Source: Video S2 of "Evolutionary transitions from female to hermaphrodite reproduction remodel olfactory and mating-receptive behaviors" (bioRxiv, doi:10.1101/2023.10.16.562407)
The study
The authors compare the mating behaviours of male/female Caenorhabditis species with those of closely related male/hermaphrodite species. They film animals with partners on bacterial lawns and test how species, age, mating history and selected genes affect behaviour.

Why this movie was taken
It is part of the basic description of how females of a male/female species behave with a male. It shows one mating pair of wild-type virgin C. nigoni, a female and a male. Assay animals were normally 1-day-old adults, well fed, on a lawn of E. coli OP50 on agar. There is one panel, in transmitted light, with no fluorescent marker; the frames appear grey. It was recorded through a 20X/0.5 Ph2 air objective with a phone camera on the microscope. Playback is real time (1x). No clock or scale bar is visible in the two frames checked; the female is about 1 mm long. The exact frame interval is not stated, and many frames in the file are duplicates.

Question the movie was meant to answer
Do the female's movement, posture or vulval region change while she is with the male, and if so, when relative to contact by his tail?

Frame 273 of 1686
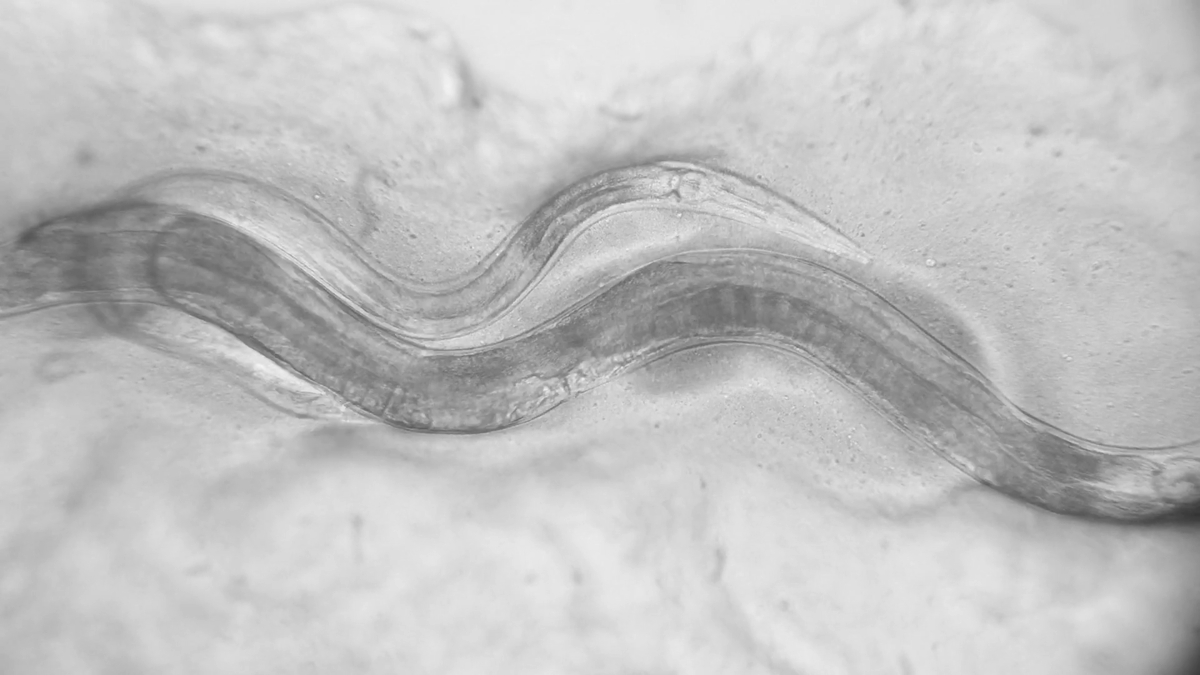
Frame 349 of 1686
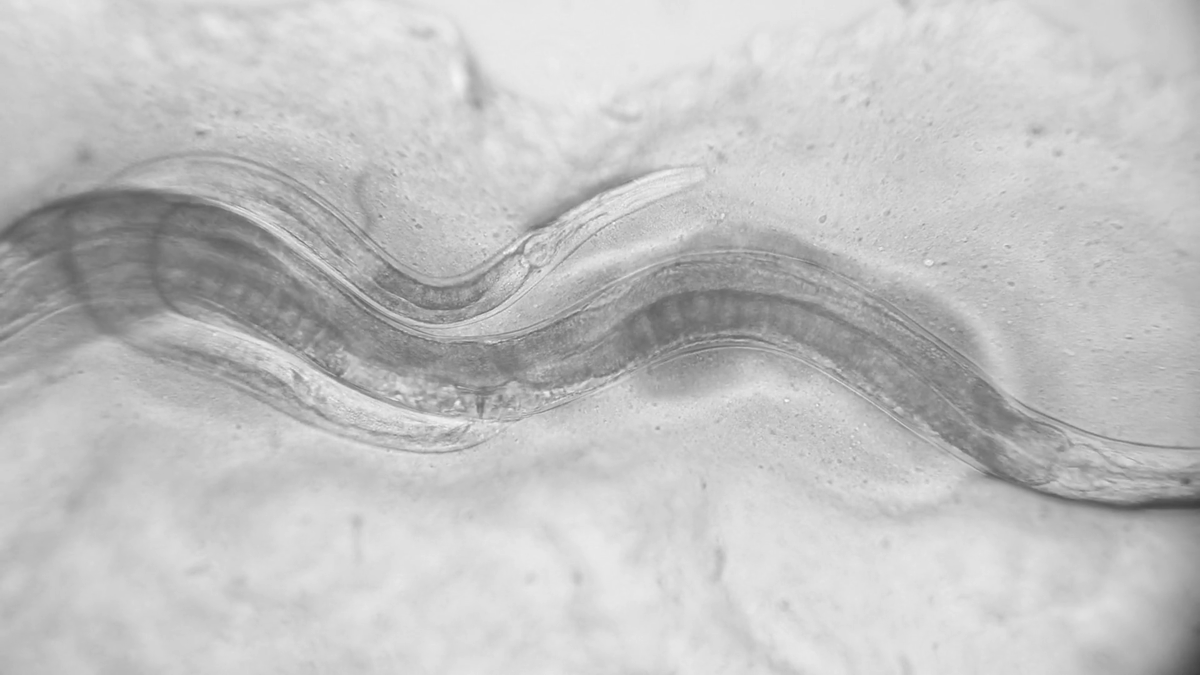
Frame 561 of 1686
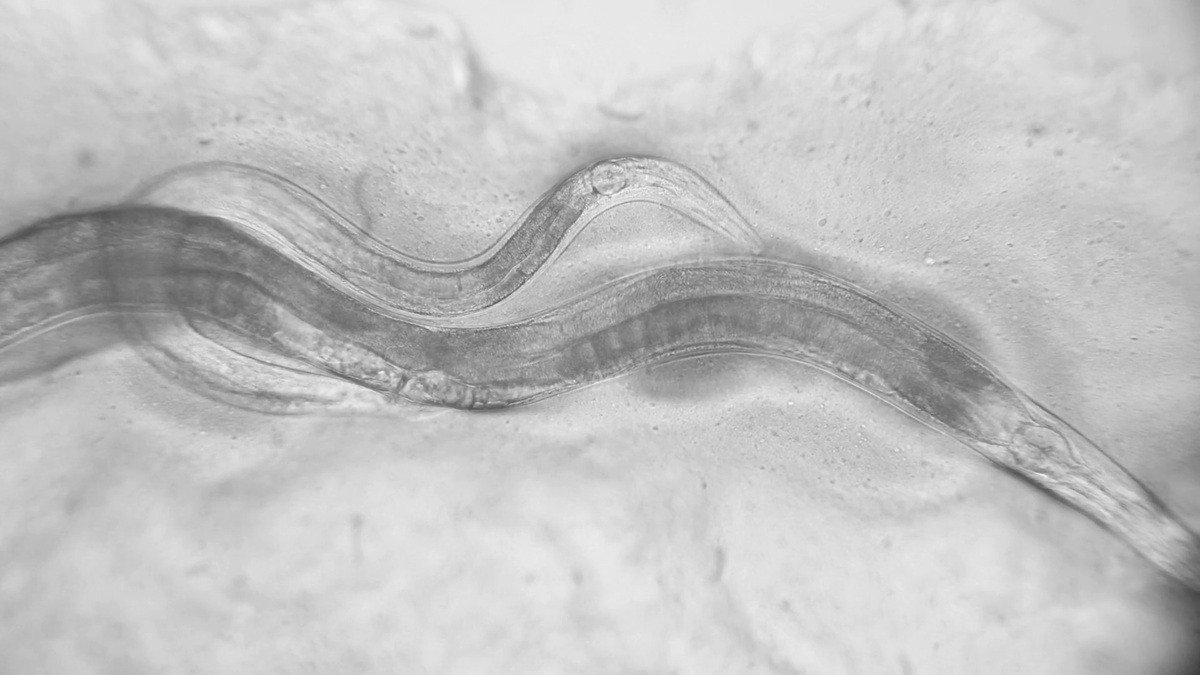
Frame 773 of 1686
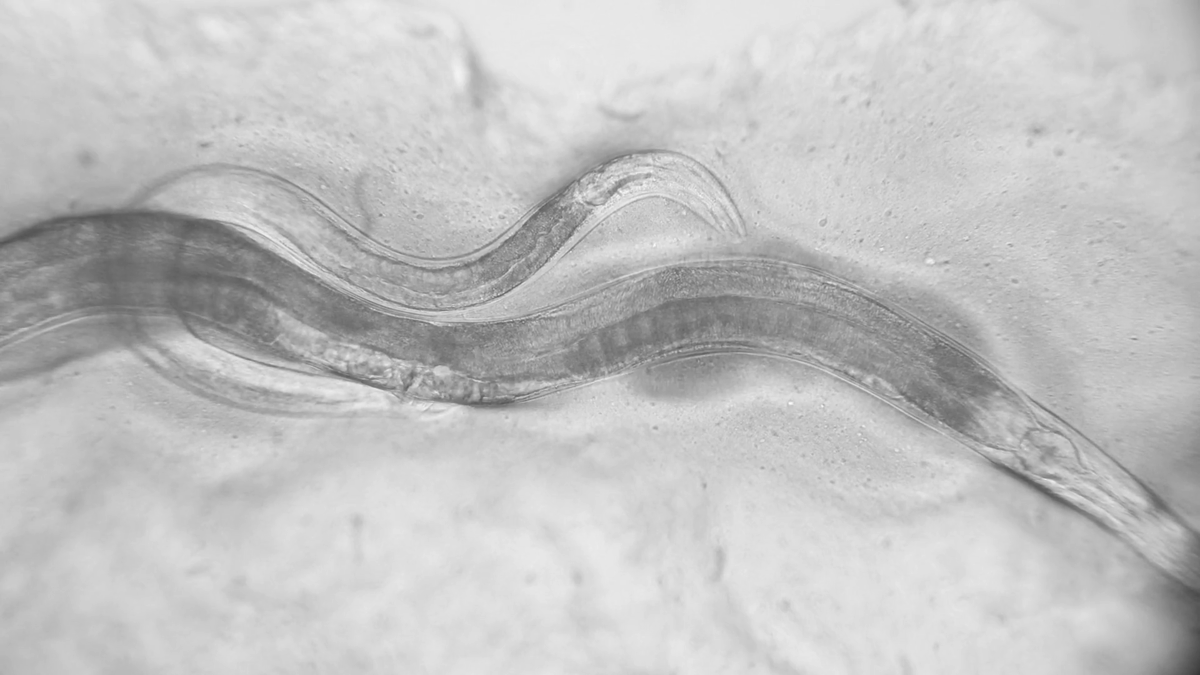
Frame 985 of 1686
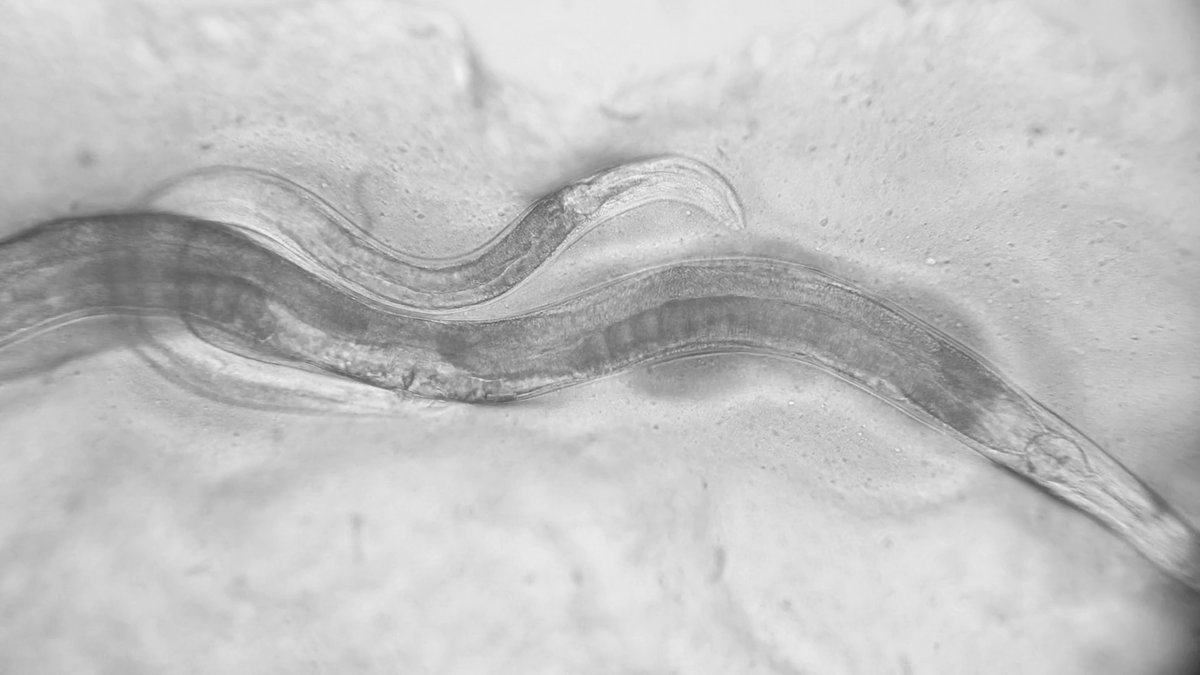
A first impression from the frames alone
Female is nearly still before any visible uterine filling begins. Her bends and pharynx are almost fixed from 561 onward, whereas the pale uterine dome appears only from about 785. If the dome is ejaculate, bulk seminal delivery cannot have started the stillness. The trigger must act earlier, such as tail contact, spicule insertion, an early or invisible secretion, or her own decision. This ordering helps separate explanations that the notes left tied.

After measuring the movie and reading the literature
Female stops well before visible sperm arrives
In the one worm pair where both events could be timed, the female stopped moving within about a second of the male tail reaching her vulva, roughly 13 seconds before her uterus visibly began to fill, which is the order the authors already describe and close to the known delay of sperm release in a related species.

What starts the arrest cannot be tested here: there is no labelled seminal fluid and no male that can insert but not ejaculate. The ordering itself is real, but it is the expected one. Stillness precedes visible filling in 2 of 2 clips where filling can be seen; only in 1 can the stop be timed against vulva contact.

In that pair the female slides back and forth under the male, with a brief pause at 304-307. When his tail and spicules meet her vulva, near frames 349-361, she is moving at 7-11 px per three frames. She slows sharply at 376-382 and is at or below about 1 px by 391, while the background is steady. The legend puts contact at 12 s, so the stop takes about 0.6-1 s. A slow straightening continues to about 540. Frame 561 marks the end of that relaxation, not the start of stillness.

The uterine wall above the vulva stays flat until about 770, after small changes at the slit from about 740. A granular pale dome grows between 790 and 880. The lag is about 13 s. The onset is approximate: brightness drifted beforehand, a strict threshold gave 835, and a small twitch occurs at about 760. In Video S6 a C. briggsae pseudofemale shows the same order, but she is already nearly still before vulva contact, which goes against using it as support for a contact trigger. S1 is too coarse to show filling; the S3 hermaphrodite never settles.

The pharynx claim is wrong. The bulb is quiet at 560-730, active at 730-835, quiet at 835-945, and pumps steadily from about 1040 with the body nearly motionless. The source says only that pumping slows. This is one animal without a usable baseline.

Bulk visible ejaculate did not start the arrest, if the dome is ejaculate, which is likely but unlabelled. The claim that the order separates the remaining explanations fails. Contact and spicule prodding fall within the same second. In C. elegans, labelled seminal fluid enters shortly after insertion as an early pool, pauses, then a second pool and sperm follow. An early soporific secretion would be invisible here. The C. remanei soporific factor is said to need the male somatic gonad.

The source states that locomotion ceases when the tail touches the vulva and that transfer follows during sedation. C. remanei females stop at spicule insertion, and C. elegans males release sperm about 14-17 s after insertion. What remains is a lag and a pumping pattern from one pair.

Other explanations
1. Early, optically invisible seminal secretion is the trigger: live, about 0.4. In C. elegans a vas-deferens TRY-5::GFP pool enters shortly after spicule insertion, then pauses, and valve pool and sperm follow (5 of 5 full matings); the source says the C. remanei soporific factor needs the male somatic gonad. Against: arrest within about 1 s leaves little time. Brightfield could not show it.
2. Mechanical or contact-chemical sensing of tail/spicules: about 0.4. For: latency of 1 s or less. Against: contact and prodding are nearly simultaneous, so they cannot be separated; the somatic-gonad requirement argues against pure mechanics; the S6 female was nearly still before vulva contact.
3. Male physically holds her: about 0.1. For: spicules inserted and bodies entwined. Against: her free anterior body is also still, and pumping is absent at 560-730.
4. Coincidental pause in her back-and-forth movement: about 0.1. For: she pauses briefly at 304-307, and the S6 female pauses before contact. Against: stillness lasts about 39 s (391-1560); Table 1 gives sedation in 16/16 virgin C. nigoni.
5. Dome is a focal or postural artefact: about 0.1. For: ROI baseline drift and a twitch at about 760. Against: local growth after registration while the background is stable, and S6 repeats it.

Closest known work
10.1101/2023.10.16.562407 (source, opened): same order, no lag. Nearest outside paper, PMC2987753 (C. remanei, opened): male inserts spicules, 'at this point the female stops moving and insemination starts immediately', with a sperm cloud shown later. Same arrest at insertion; differs in giving no delay. PMC1564418 (C. elegans, opened): insertion-to-initiation 14.4 s, release 17.2 s; same kind of lag, no female arrest measured. PMC3219595 (C. elegans, opened): labelled seminal fluid enters in an early pool before sperm; the key limit on the inference. Garcia, LeBoeuf & Koo 2007 Genetics (soporific factor, C. remanei): not found by search and not opened; known here only through the source's citation. Left as new: a lag of about 13 s in one C. nigoni pair, and return of pumping during stillness in the same pair.

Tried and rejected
Whole-frame difference as a stillness score (mixes male motion and pumping; replaced by background-corrected patches). Phase correlation on the vulval box (jumps at about 495, 1060-1100 and after 1450 in the kymograph, so late dome brightness was not interpreted). 5-SD brightness threshold for dome onset (gave 835; drifting baseline). Edge-row tracking: its jump at 832 is a switch between two edges, not smooth growth. Male-tail residual as a sign of flow: it stepped down from about 1.1 to 0.7 around 780-830, near filling, but focus and twitching could do this, so it was not used. Pumping before contact: bulb is blurred or out of frame, so no baseline. Absolute pump rate not given, because only every third frame was available.

